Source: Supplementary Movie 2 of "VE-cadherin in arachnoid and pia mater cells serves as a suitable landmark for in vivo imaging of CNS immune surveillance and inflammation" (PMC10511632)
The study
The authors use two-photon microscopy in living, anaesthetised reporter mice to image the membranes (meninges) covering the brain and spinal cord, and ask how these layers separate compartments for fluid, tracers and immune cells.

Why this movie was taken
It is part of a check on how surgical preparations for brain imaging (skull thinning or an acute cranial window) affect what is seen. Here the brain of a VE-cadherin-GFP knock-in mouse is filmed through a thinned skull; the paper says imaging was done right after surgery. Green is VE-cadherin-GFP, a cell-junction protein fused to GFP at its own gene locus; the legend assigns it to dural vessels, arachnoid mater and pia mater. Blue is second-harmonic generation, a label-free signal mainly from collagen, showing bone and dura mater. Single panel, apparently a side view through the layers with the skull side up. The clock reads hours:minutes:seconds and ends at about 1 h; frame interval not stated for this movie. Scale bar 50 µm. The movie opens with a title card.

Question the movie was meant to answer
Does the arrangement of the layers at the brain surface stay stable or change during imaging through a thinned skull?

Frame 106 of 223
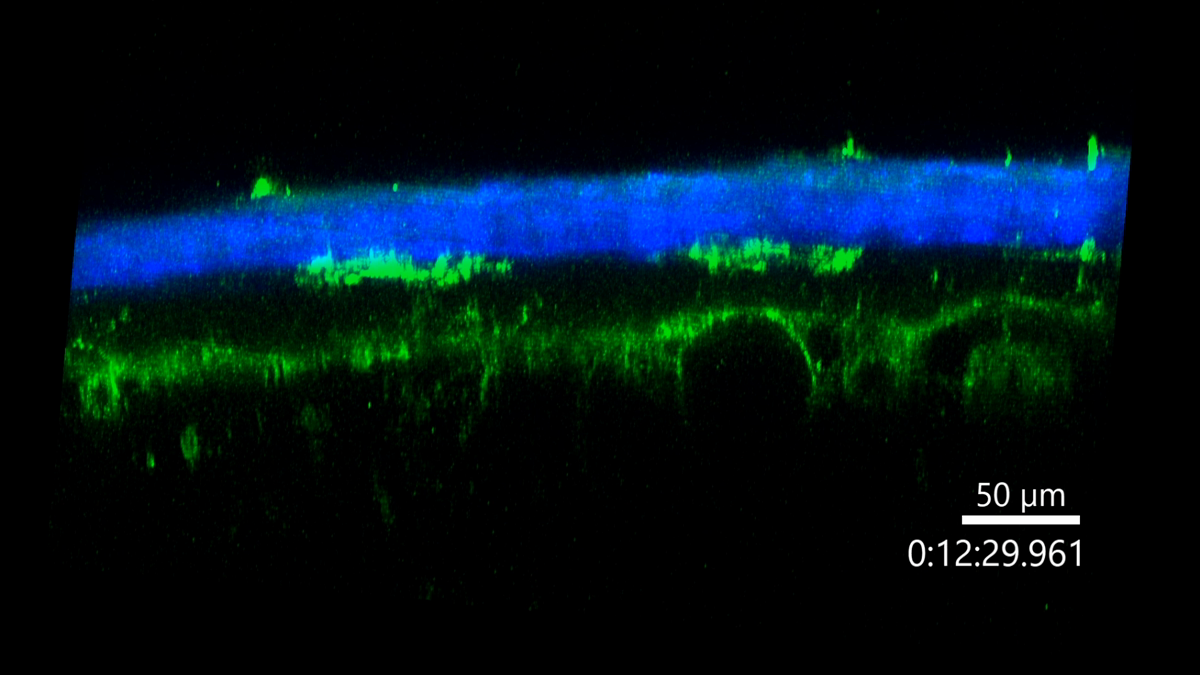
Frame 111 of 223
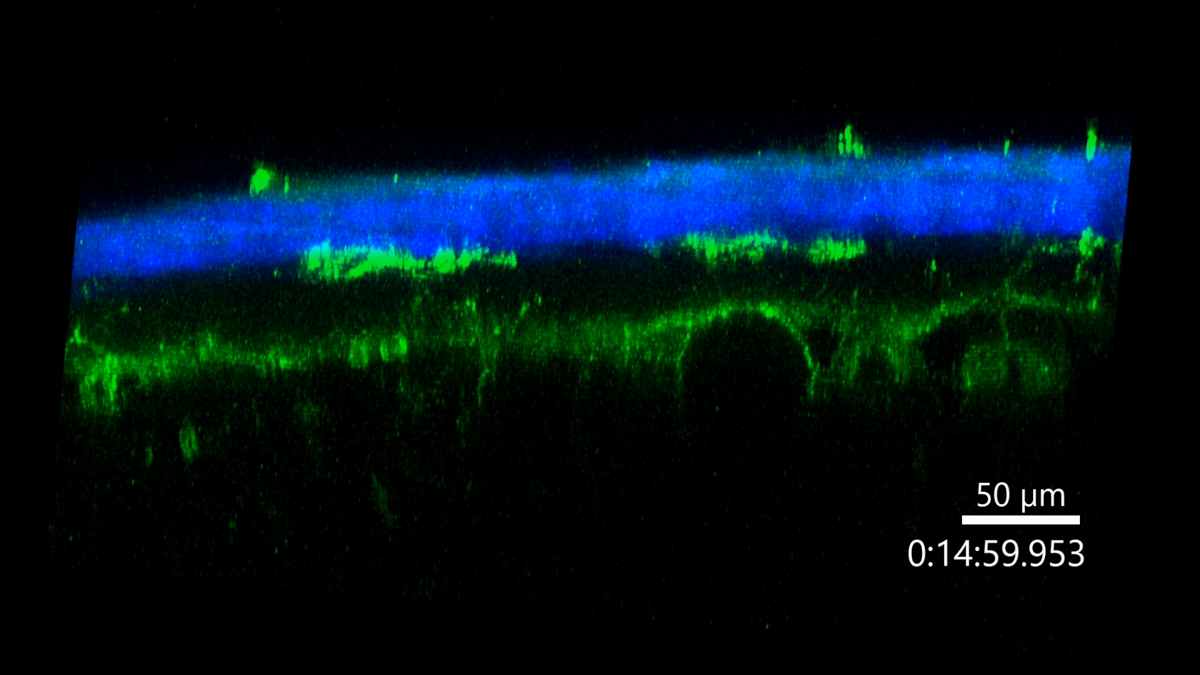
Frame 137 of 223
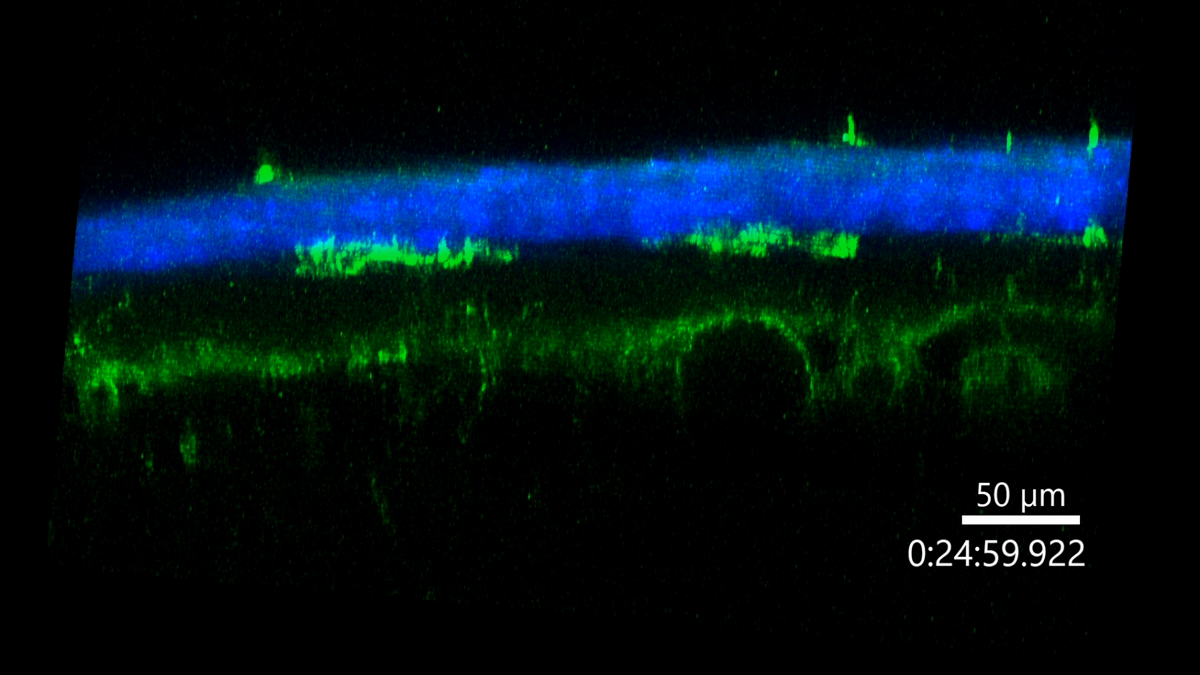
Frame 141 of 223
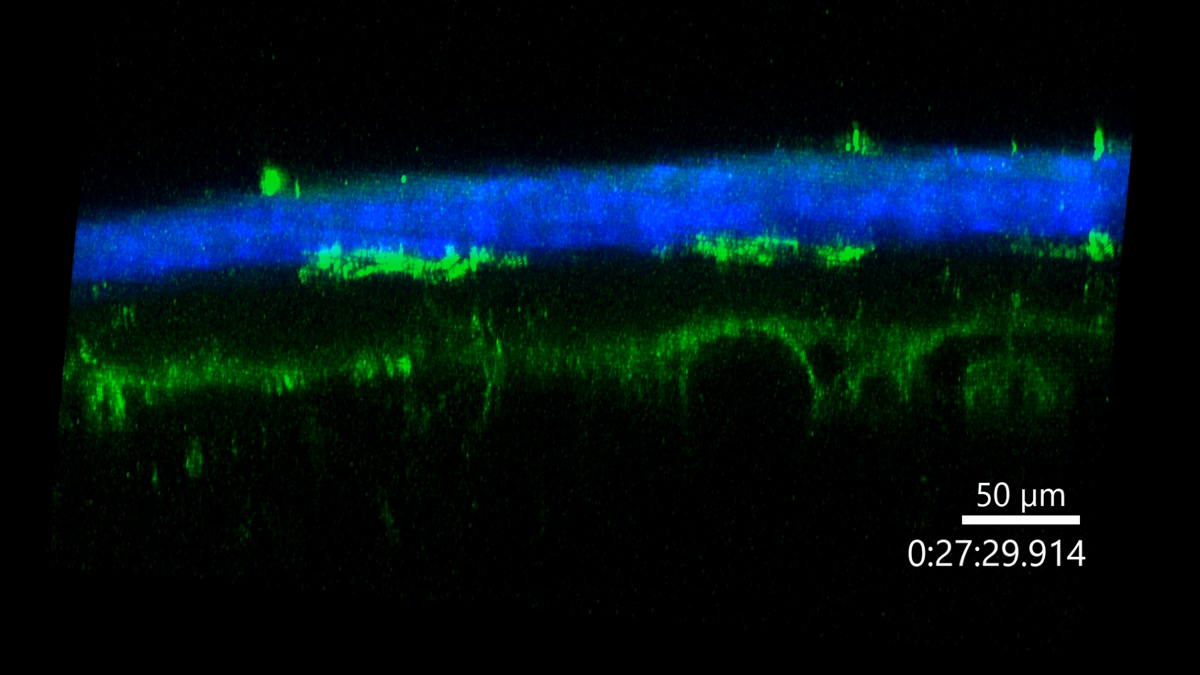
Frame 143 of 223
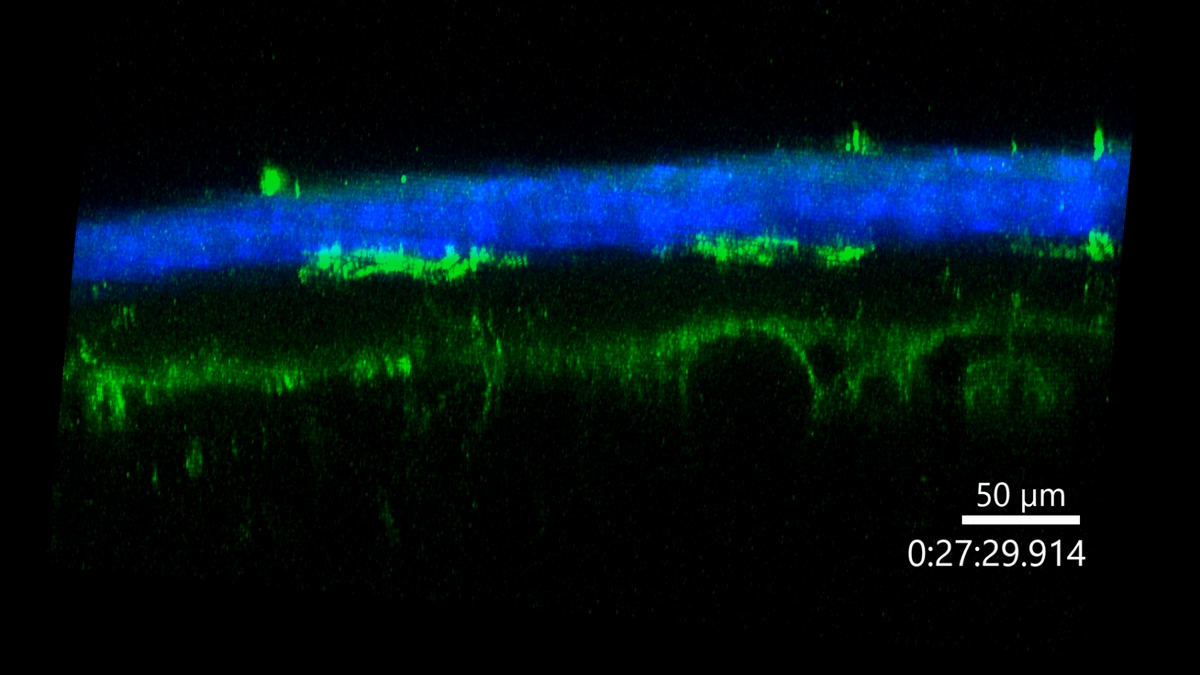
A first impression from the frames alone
VE-cadherin-positive strands and spots persist inside the opening gap, some near mid-depth, as if tissue is being drawn out instead of cleanly cleaved. Seen: small spots above the paired strand become a distinct V-shaped pair from about frame 155. They stay roughly mid-gap while the strand below recedes with the brain, leaving a lengthening break. Beaded strands near the field edges cover more of the gap height as it widens, but no unbroken bridge is resolved. Known: dural border cells are described as the weak plane at this interface, and the background assigns no VE-cadherin structure to this interval. Inference: these could be split border tissue, stretched arachnoid attachments, small bridging vessels or migrating cells. Intermediate positions would mean the split occurs within a layer, leaving remnants on both sides.

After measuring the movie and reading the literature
Green strands left in a widening brain-surface gap
As the brain surface sinks away from the dura beneath a thinned skull, green junction-protein strands stay in the gap; of six followed, two move with the brain and one holds an in-between depth, which hints at tearing or stretching of weakly joined tissue in an already disturbed preparation.

The tests that would decide cause and identity could not be run: there is no raw stack, vessel dye, border-cell marker or GFP-negative control for this movie. What follows concerns motion in one animal.

Beneath a thinned skull, the brain surface sinks away from the dura over an hour. The interval between collagen signal and green leptomeninges grows from about 28 to about 50 um in four of four windows, with constant dural thickness. The paper reports this widening and regards it as a surgical artefact.

Green spots and strands persist inside the gap. I asked which layer each follows: 0 means dura, 1 means brain. Brain landmarks scored 1.09 and 0.83; a spot above the bone scored -0.12, though its track slid sideways. Of six gap features, two follow the brain. These include the V-shaped central pair, which the first reader thought stayed near mid-gap. One, at upper right, is intermediate (0.32 and 0.37), keeping about 45% of gap depth. One at the left edge is mostly dura-like in one track but undecided in a second. Two are undecided. Near the right edge, an oblique early link later looks like a stub and a fragment, by eye and in a dimming movie.

The anatomy is seen in one other thinned-skull recording. Stacking the slices of Movie 3A gives a side view with many VE-cadherin strands in the gap, several appearing to reach both faces. The one examined in plan view is a thin branched line, unlike the double-walled, dye-filled dural vessels. Supplementary Figure 1A shows such strands too, without comment, but probably in the same field.

The best reading is separation through weakly joined border or arachnoid tissue. Remnants leaving with the brain are seen; remnants on the dural side are weakly supported; stretching rests on one track. Some evidence goes the other way. That track moved sideways. The brain band broadened in two other windows, so uneven opening along the line of sight is possible there. The height test failed one of its near-empty controls, and one strand in Movie 3A carries a faint red line, so vessels remain possible.

The idea is not new. The source paper names border-cell detachment as a possible cause, and a review describes torn border cells left on either the arachnoid or the dura. What is left is a live view of such strands moving: a modest case in a surgically disturbed preparation, not evidence about normal meninges.

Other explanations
1. Clean cleavage with spots on uneven faces (20%): fits A and B, allows F; does not easily fit C's steady depth or the strands that appear to span the gap in Movie 3A.
2. Small bridging vessels (12%): VE-cadherin is strongly endothelial and the main movie has no dye. In Movie 3A a faint thin red line follows one strand, and red near green objects is 1.5-2.3 times the surround in gap slices, against 1.3-2.2 in other layers. It may be bleed-through; vessels are not excluded.
3. Projection or tracking artefact (10%): uneven opening along the line of sight, or a jump between neighbouring beads, could make C look intermediate. The brain band in C's window did not broaden (FWHM 32.7 to 25.7 px), but in D's window it broadened from 17.7 to 45.3 px and in A's from 41.7 to 53.0, so uneven opening is possible elsewhere. C also shows as an intermediate line in the kymograph, to about 45 min.
4. Migrating cells or autofluorescent debris (3%): C moved sideways more than dural patches (4.5-8 px) and opposite to brain vessels. Shear, recoil, bead switching or slow movement cannot be separated.
Dimming (green mean 24.7 to 15.9) would hide strands, not create them, but could make a strand look broken.

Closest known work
Nearest: PMC9857428 (opened, passages), a review saying torn dural border cells may remain isolated on the arachnoid surface or on the dura. Same concept; differs as a review of human chronic subdural haematoma.
PMC10511632 (source, opened): same movie and widening, border-cell detachment named as a possible cause; differs in not describing or tracking the strands.
PMC13296420 (opened, passages): tissue disruption with ruptured junctions in the border-cell layer; no live imaging in the passages read.
PMC8281977 (opened, passage): places dural border cells against arachnoid barrier cells.
PMC5595162, PMC4400075 (abstracts only): thinned- or intact-skull imaging chosen to preserve tissue; contrast only.
What is left as new: live co-motion of strands in the gap, in one animal, with one clean intermediate track. Eight searches found no match; much older electron microscopy lies outside this open collection.

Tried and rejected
Block detection failed, redone. Phase correlation for brain shift read near zero although the band moves in position, so it failed its positive check and was dropped. Phase correlation of local sideways shift is the same kind of measure and is only indicative. E's first track used a wrong dural edge (d = -98 um); its second gave about 0.5 with a plateau near 70 px. D and F's second track are uninformative and counted as such. The bridge count in Movie 3A merged noise (one component of 256,249 voxels) and is not used. The occupancy test failed one of its two near-empty controls. The red/green ratio is confounded. Slice spacing of Movie 3A is unknown, so its gap was not measured in um.

